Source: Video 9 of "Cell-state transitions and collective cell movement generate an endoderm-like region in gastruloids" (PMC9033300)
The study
The authors grow small 3D aggregates of mouse embryonic stem cells (gastruloids) in Activin and FGF, with a pulse of the Wnt agonist Chiron from 48 to 72 h after plating, and study how an initially unpatterned aggregate becomes organised.

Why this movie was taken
It follows one live aggregate after the pulse (the caption does not restate the treatment; pulsed is presumed). The line is E-cadherin-GFP/Oct4-mCherry; Oct4 is not shown. Left panel: sulforhodamine B (SRB) added to the medium, marking extracellular space and so cell outlines; bright yellow is high signal, cell interiors look dark. Dead cells and small vesicle-like spots can also be very bright in SRB. Right panel: E-cadherin-GFP in the same aggregate, blue low to yellow high. Two-photon imaging near the midplane, frames 2 to 4 min apart. The printed clock runs from 82 to 97 h. Scale bar 100 µm. Tilted image edges and black corners probably come from image registration.

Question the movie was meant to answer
How do the aggregate's shape, its cells and its E-cadherin signal change over time, if at all?

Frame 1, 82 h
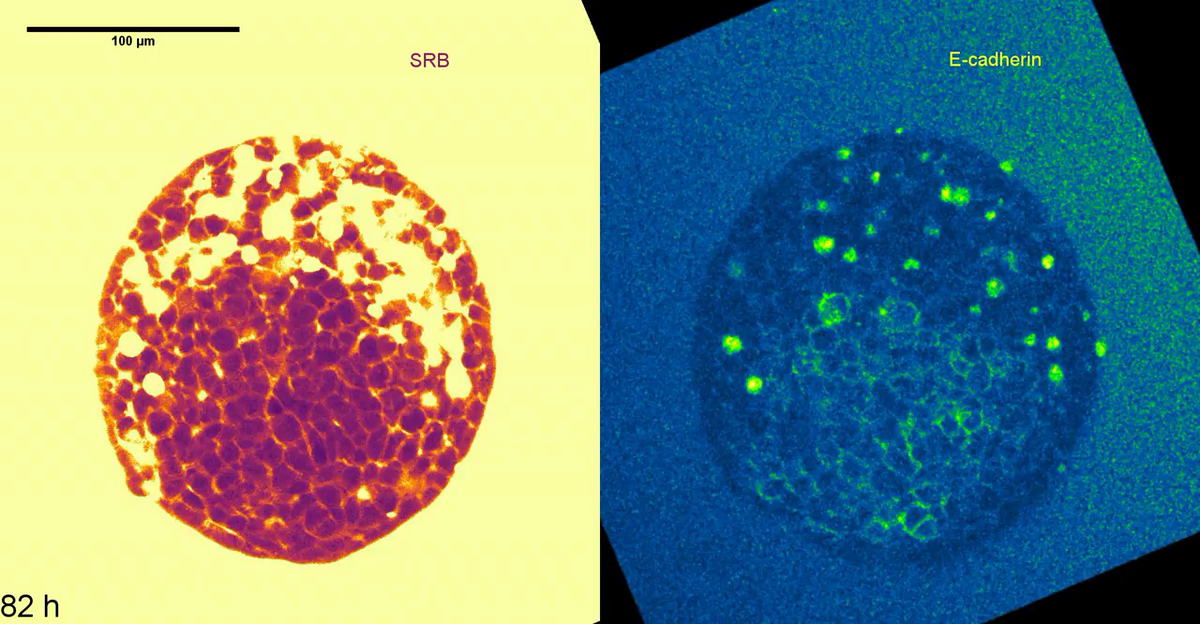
A gastruloid is a ball of embryonic stem cells that, without an embryo's surrounding tissues, can break symmetry and form different cell types at its two ends. Its starting cells hold together through E-cadherin, which binds between neighbours and links to their actin cortex. In embryos and other gastruloids, Wnt and Activin/Nodal signalling push such cells toward mesendoderm, often with loss of E-cadherin and looser contacts. Differences in adhesion and cortical tension can then sort cells. The movie tests whether shape, packing and E-cadherin change together after the pulse.

At 82 h, about 10 h after the presumed pulse ended, this aggregate is already asymmetric inside a nearly round outline roughly 190 µm across. One side is a compact mass whose cells press together with thin SRB-filled gaps, and E-cadherin outlines many of their contacts, unevenly. On the other side, cells form loose strands around wide spaces open to the medium, with little junctional E-cadherin. This fits a partial epithelial-to-mesenchymal-like change, though one frame cannot show how it arose, and cell identity is unmarked. The compact spots there probably are not junctions: several match round SRB-bright bodies, suggesting dead cells or vesicles. Flattened cells with weak E-cadherin line parts of the compact side's surface.

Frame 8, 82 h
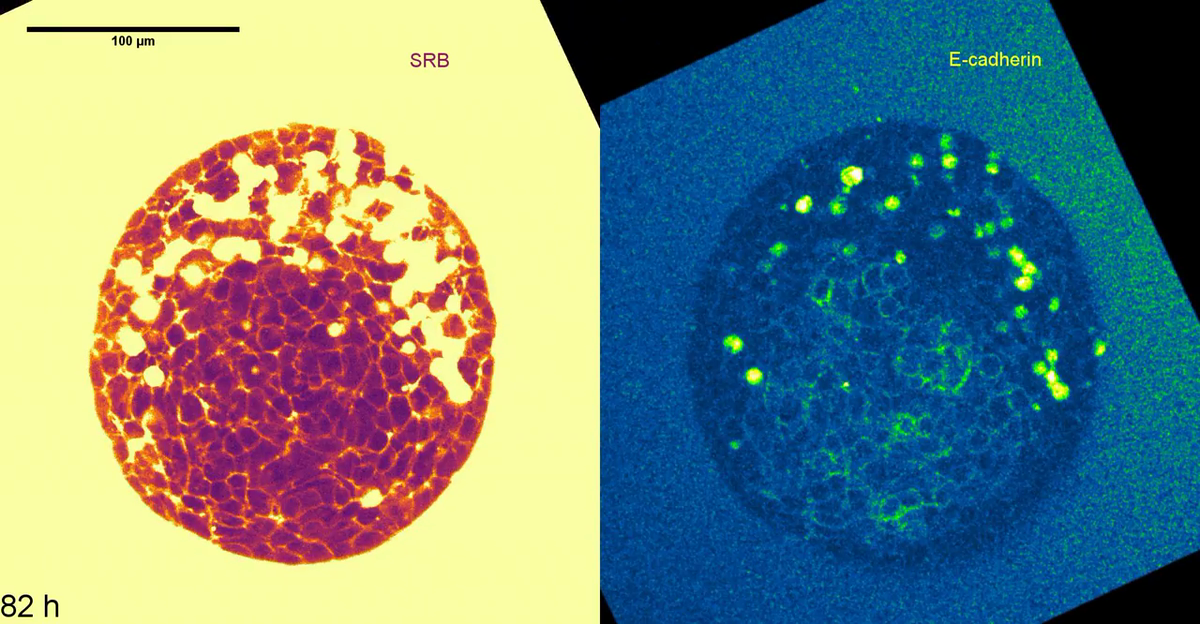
The aggregate keeps its two-part organisation over this interval, which is probably well under an hour: a compact, E-cadherin-bearing mass lies against loose tissue, within an almost unchanged round outline. Inside the mass, cells remain tightly packed, but the brightest E-cadherin contacts are now in a few separate clusters of cells rather than the broader network seen before. Neighbour exchange and junction remodelling could produce this. However, many cell outlines and bright bodies change together early in the interval, so a small shift in focal plane or a roll of the aggregate could too, and I would not call it E-cadherin loss.

On the loose side, the wide spaces persist beneath a thin, mostly continuous rim of cells. Bright bodies, probably dead cells or debris, sit grouped in these spaces, and several groups then hold their places, suggesting they are trapped there rather than drifting freely.

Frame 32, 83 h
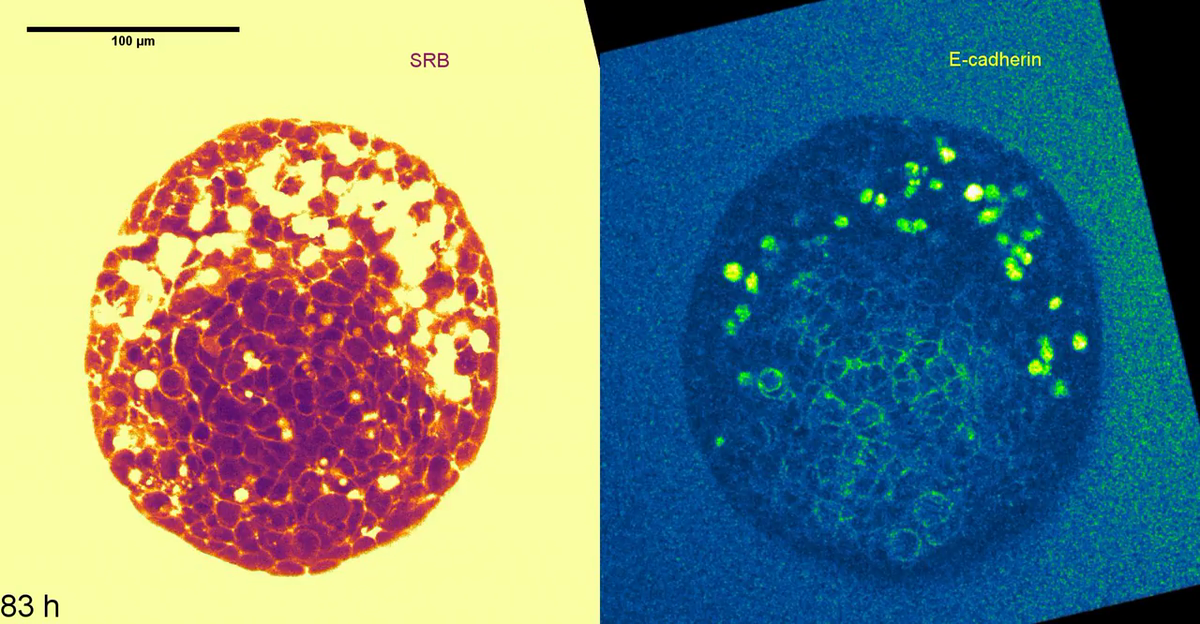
The aggregate keeps its two territories, while its outer layer seems to be closing over the loose tissue. Gaps through the rim early in the interval let the internal spaces open to the medium; later, flattened cells form an almost unbroken edge there. Surface cells probably spread and reattach across the openings, although a slight change of optical section could hide some gaps. The spaces beneath do not shrink clearly, so the loose tissue is being enclosed rather than compacted.

In the compact mass, E-cadherin again outlines a broad network of contacts, so the earlier clustering did not begin a lasting loss. The network occupies the core, with dimmer cells along its flanks. One rounded cell beside the loose tissue keeps a full E-cadherin ring for several successive views; it may be rounding for division, but no split is seen. More small SRB-bright bodies now lie among the packed cells, possibly dying cells or vesicles. The outline is at most slightly longer, too little to call elongation.

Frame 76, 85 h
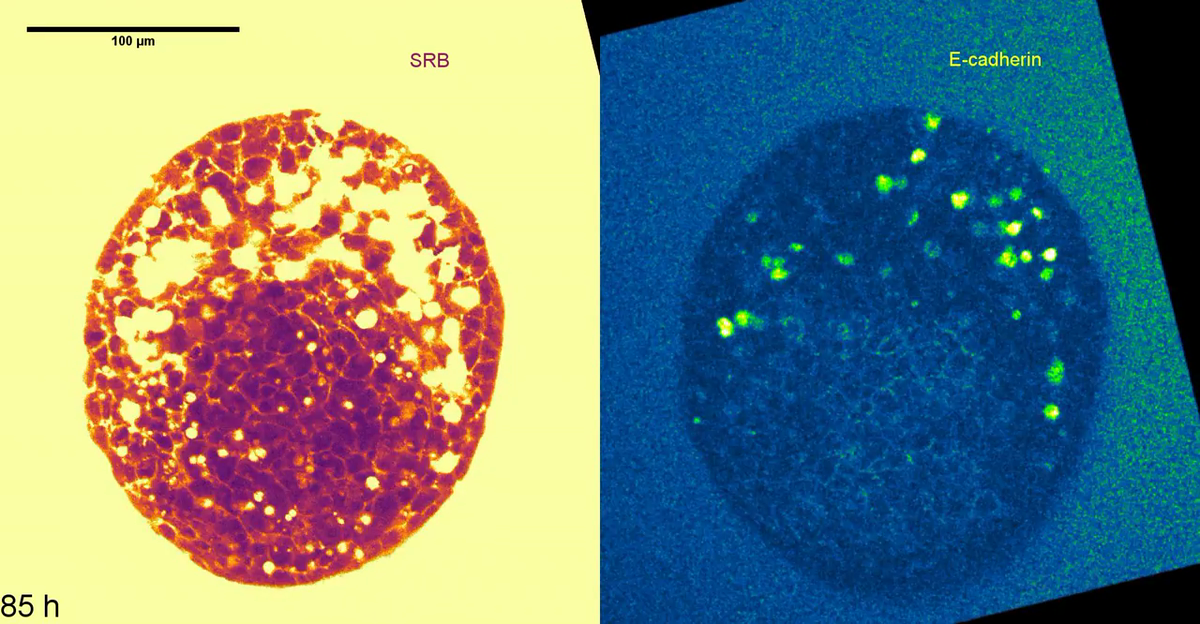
Cells of the compact mass are losing visible E-cadherin at their contacts while staying packed. The junctional network is strong at 83 h, declines steadily from then on, and stands out mainly in a few cells near the pole opposite the loose tissue; by 85 h those bright outlines are gone and less than half of the outlined area remains. Reduced synthesis with endocytosis of junctional E-cadherin could do this. Bodies elsewhere keep their E-cadherin-GFP brightness, so general dimming is unlikely, though bleaching of the weaker junctional pool or a shifted section remains possible.

From about 84 h the tissue also begins to flow. Cells in the middle of the core move toward the compact pole at roughly 4 µm/h, while cells along both flanks move toward the loose pole at a similar speed. Opposite motion of core and flanks is not what a simple roll or spin would give, so cells are probably rearranging as a collective.

More round SRB-bright bodies lie among the packed cells, mostly dark for E-cadherin, so dying cells, fragments or dye-filled vesicles are likelier than stores of internalised junctions.

The rim is again notched beside the loose tissue, so the closure I described earlier was not lasting. The aggregate is slightly longer along its loose-to-compact axis.

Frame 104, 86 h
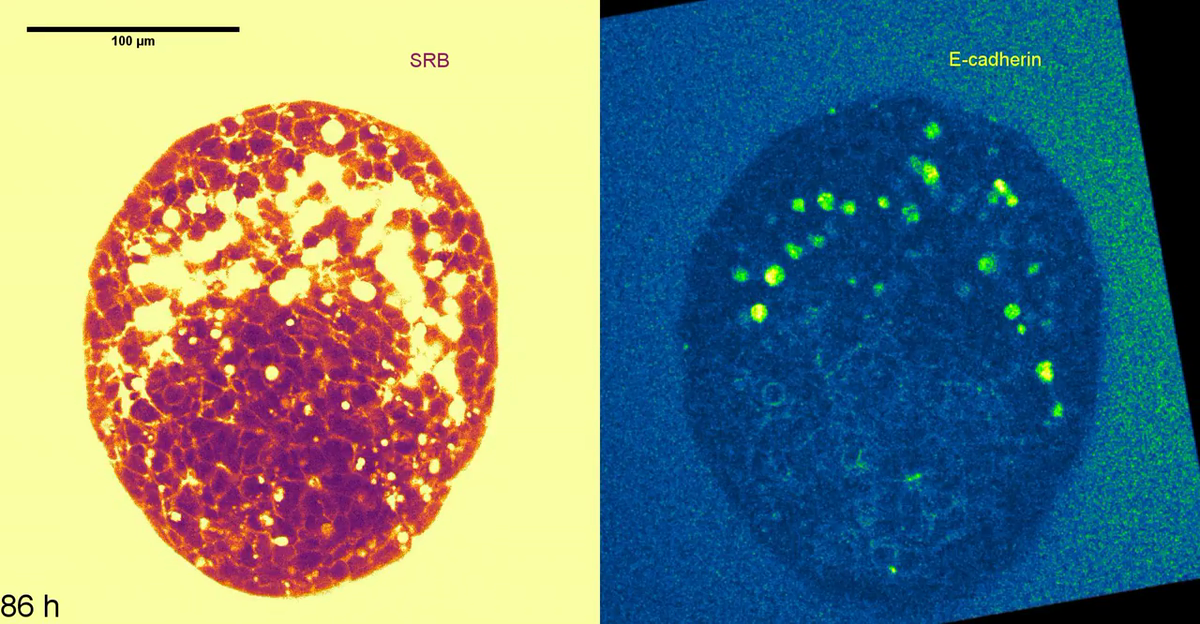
The aggregate is circulating its cells: the middle of the core streams toward the compact pole at about 10 µm/h, while cells along both flanks travel the other way, toward the loose pole, at 3 to 5 µm/h. The core stream outruns the compact pole itself, so cells there probably spread sideways and join the returning flanks. No force is measured, so what drives this is unknown.

The outer layer is sealing again over the loose tissue. The rim was notched there at 85 h, but by 86 h cells join edge to edge around that pole, and the layer covering the spaces thickens from about 23 to 35 µm. Arriving flank cells probably supply it, with re-adhesion closing the gaps. The large spaces persist between this shell and the core, so the loose tissue is being enclosed rather than eliminated.

Core cells remain tightly packed while junctional E-cadherin stays low. Contacts near the loose tissue stand out briefly, then fade, leaving a faint mesh and a few brighter outlines. The dimming has therefore lasted. The brightest E-cadherin spots still sit with round bodies in the spaces, so they probably do not report junctions.

The aggregate is modestly longer, 227 to 236 µm, without widening, and tapers at the compact pole.

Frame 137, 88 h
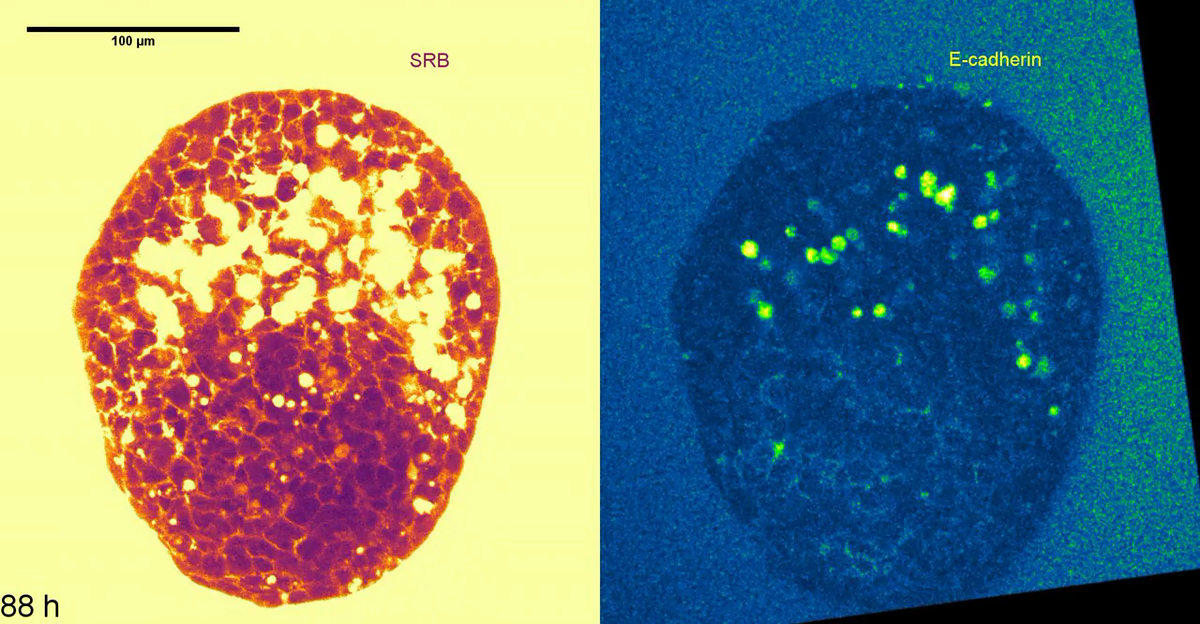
The tissue circulation continues and visibly builds the cap over the loose pole. From 86 to 88 h, cells in the middle of the core move toward the compact pole at about 8 to 10 µm/h, and cells along both flanks move toward the loose pole at about 6 µm/h. The layer covering the spaces thickens from about 35 to 45 µm over the same interval, and its rim stays closed, so this closure has outlasted the earlier, brief ones. Flank cells are its likely source. The large spaces, crossed by cell strands and holding bright bodies, are being buried deeper as a result.

Length and width both rise by a few percent, leaving their ratio near 1.2; it was below 1.1 at 82 h. Growth adds size, but the opposed flows show that cells are also rearranging along the axis, so the early elongation I suggested remains plausible. The flank indentation has smoothed out.

Core cells remain packed with only a faint E-cadherin mesh. A few contacts near the compact pole brighten around 87 h, then fade, so no lasting recovery follows. Fewer SRB-bright bodies lie near that pole, while a small group appears near the core's border with the loose tissue; the stream may be displacing debris, or neighbours clearing it.

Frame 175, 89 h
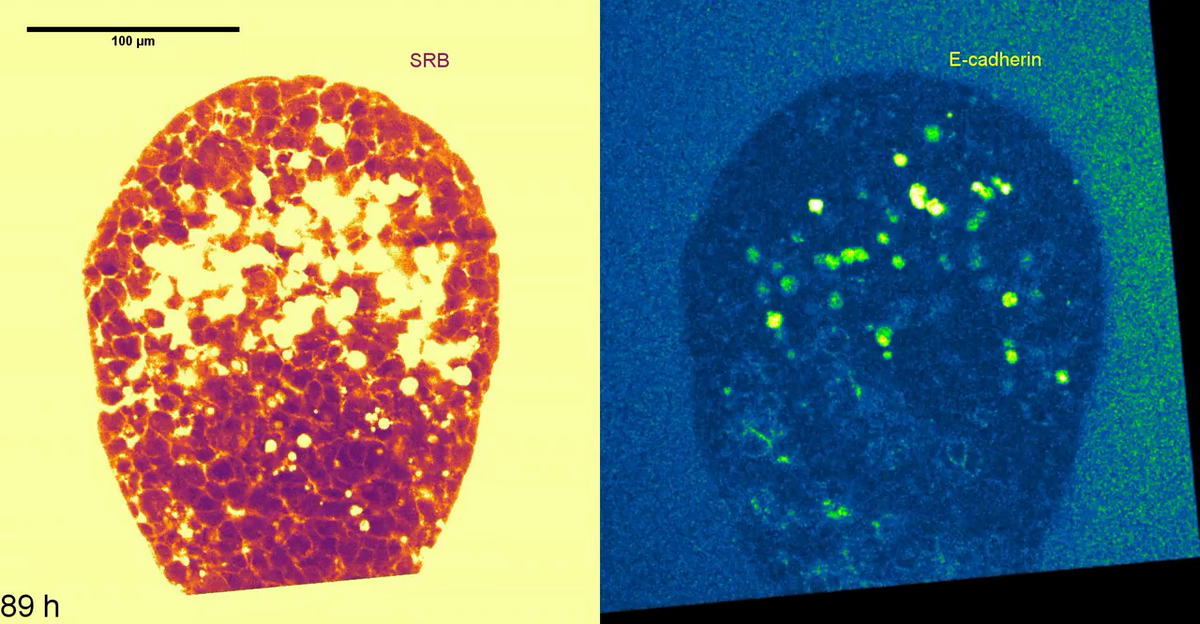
The core's stream toward the compact pole is now at its fastest, about 14 µm/h along the midline, and the aggregate appears to be elongating with that end as a tapered extension. The flanks straighten and converge toward the compact pole while maximum width falls slightly. That pole has moved beyond the field, so its flat end is only the image edge; the visible length alone matches the whole aggregate at 88 h. Flank cells beside the core have almost stopped moving toward the loose pole, although those on one shoulder still do. Narrowing with directed cell movement resembles convergent extension, whose hallmarks were seen in other elongating gastruloids [PMC10866519], but neighbour exchange is not resolved here.

At the loose pole, the cap of closely apposed cells thickens from about 45 to 55 µm, leaving the large spaces as a band between cap and core. Cells delivered along the shoulder probably add to it and re-adhere, yet junctional E-cadherin there stays very weak, so other adhesion molecules may contribute.

In the compact mass, a few contacts along one flank keep brighter E-cadherin for much of the interval, and cells elsewhere show only a faint mesh. Expression is patchy, without general recovery.

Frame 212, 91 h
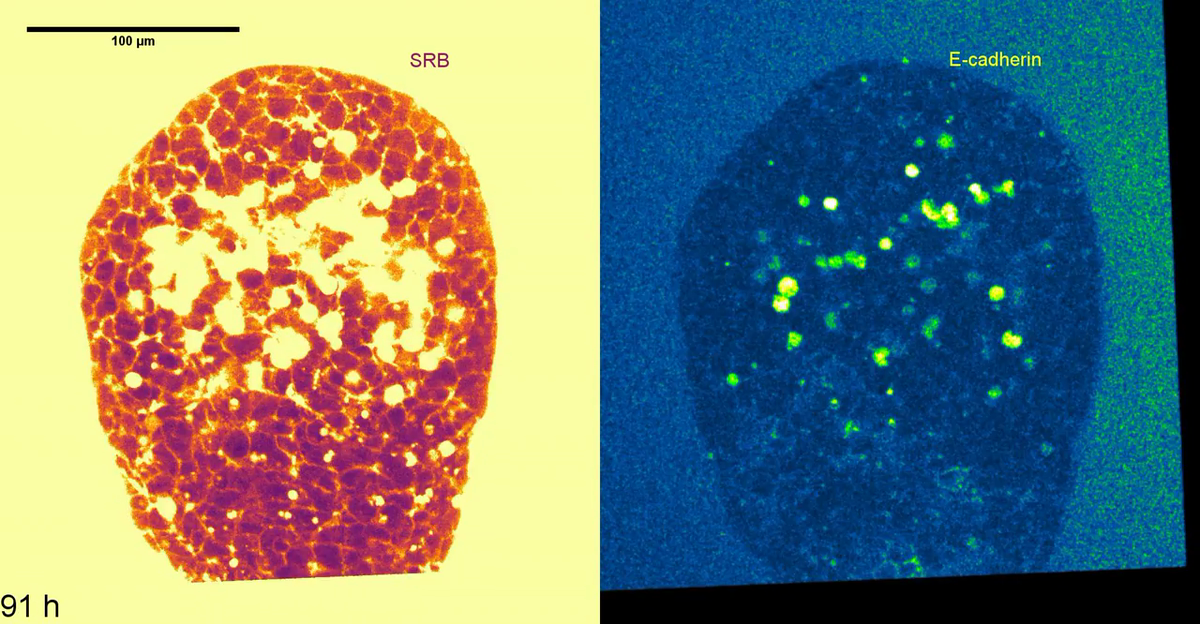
Core cells keep streaming toward the hidden compact pole, at about 9 µm/h along the midline, while the cap has stopped thickening at about 55 µm. The flow toward the loose pole has nearly ended except on one shoulder, which fits a cap no longer being supplied. Maximum width is unchanged and the compact pole is outside the field, so cells leaving toward it suggest continued extension but do not measure it.

Along both flanks, cells now form a layer several cells deep where spaces had reached nearly to the surface. The spaces are therefore more central, though not smaller: neighbouring ones merge into wider pools. Outer cells probably crowd and re-adhere around them, though a shifted section could contribute. From about 90 h, core cells meet the loose tissue along a smoother, arched border; differences in adhesion or cortical tension could sharpen it, but neither is measured.

A few core cells carry complete E-cadherin rings until about 90 h. Flank rings fade, but the brightest group lies at the edge of the field nearest the compact pole, so the stream may be carrying E-cadherin-bearing cells out of view; by 91 h a faint mesh with small patches remains. E-cadherin-bright bodies largely keep their arrangement within the spaces, consistent with trapped debris.

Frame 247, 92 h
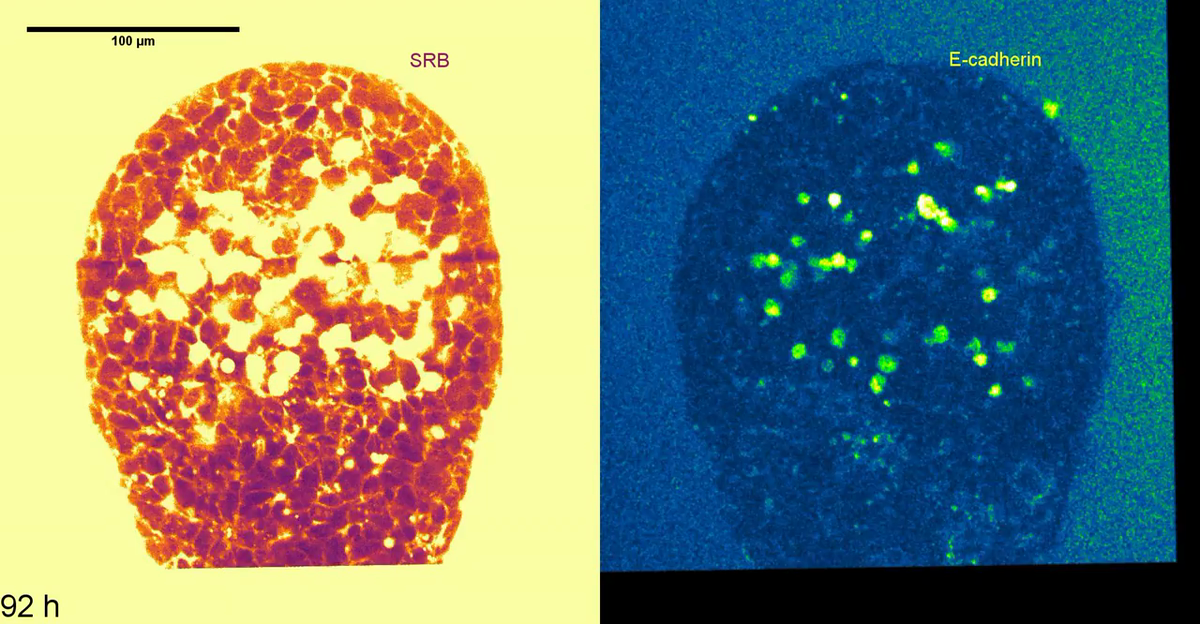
The aggregate's loose tissue is reorganised around its spaces without filling in. Cells and strands divide some of the broadest pools into smaller pockets between 91 and 92 h, yet the total space filled with SRB does not shrink, so cells are rearranging across the gaps rather than closing them; a shifting section could also cut more strands. Many E-cadherin-bright bodies keep their relative positions, arguing against wholesale mixing there.

The smooth arch where core meets loose tissue breaks up early in the interval, leaving an irregular border with pockets and bright bodies along it. The sharpening I described at 91 h was therefore not lasting, and gives little support to tension-driven sorting. Midline core cells still move toward the compact pole, now at about 6 to 7 µm/h, while the cap and most of the loose tissue are nearly still. The stream is thus slowing but still pulls on the border.

Cap cells lose some of their close apposition by 92 h, with more small SRB-filled gaps between them, while the loose pole rounds into a more symmetrical dome. Width barely changes and the compact pole remains out of view, so elongation cannot be measured. Core cells stay packed with very weak junctional E-cadherin; a faint ring near one flank and scattered puncta are no general recovery.

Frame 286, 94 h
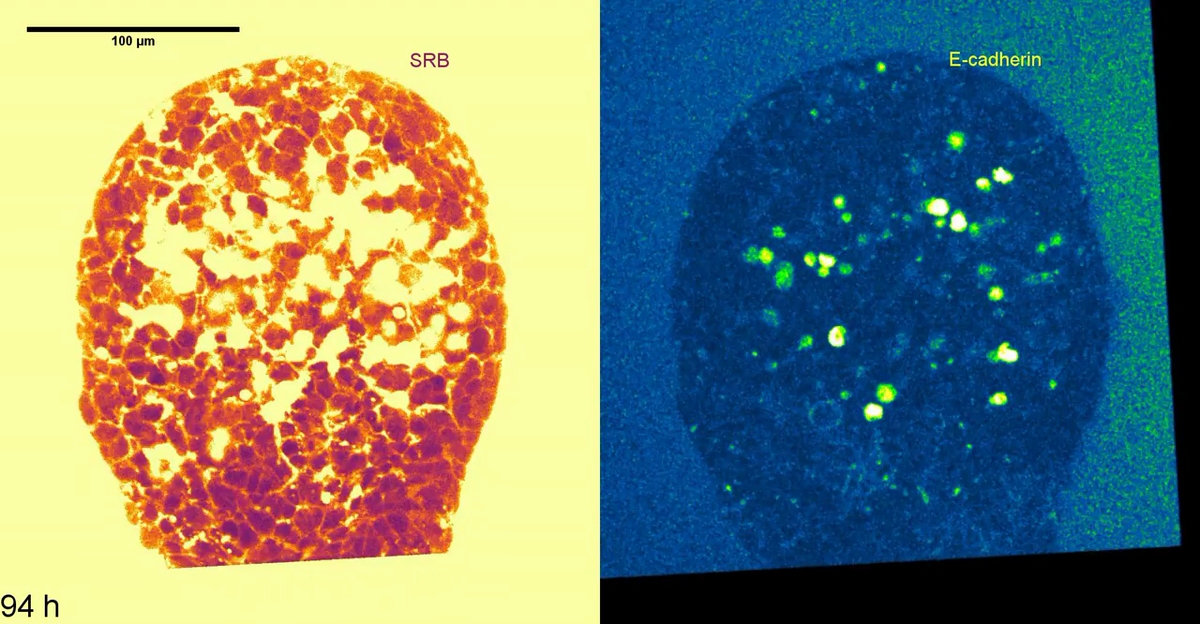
The aggregate's loose organisation is spreading into its core, so close packing now survives mainly nearest the compact pole. From about 93 h, a wedge of SRB-filled space persists on the midline where core meets loose tissue, and by 94 h narrow gaps extend beyond it; the SRB-bright share of the core just below the border rises from about 8 to 14%. Cells along the core's flanks become rounder and more separated. In the cap, too, gaps widen progressively.

Two processes may combine. The midline stream continues at about 7 µm/h until 93 h, then halves, so it probably draws the border and its spaces toward the compact pole. Local loss of adhesion could also open gaps between cells, since gaps widen in the nearly still cap as well. Core cells had lost most visible junctional E-cadherin hours earlier, so other adhesion may have held them meanwhile, although the stream means that many cells now in view came from nearer the border. A shifted section could contribute. One faint E-cadherin ring persists near the border from 93 h, but it surrounds an SRB-filled body, probably a leaky, dying cell rather than a re-formed epithelial contact.

Maximum width barely changes while the broad part of the body reaches further toward the compact end, still out of view.

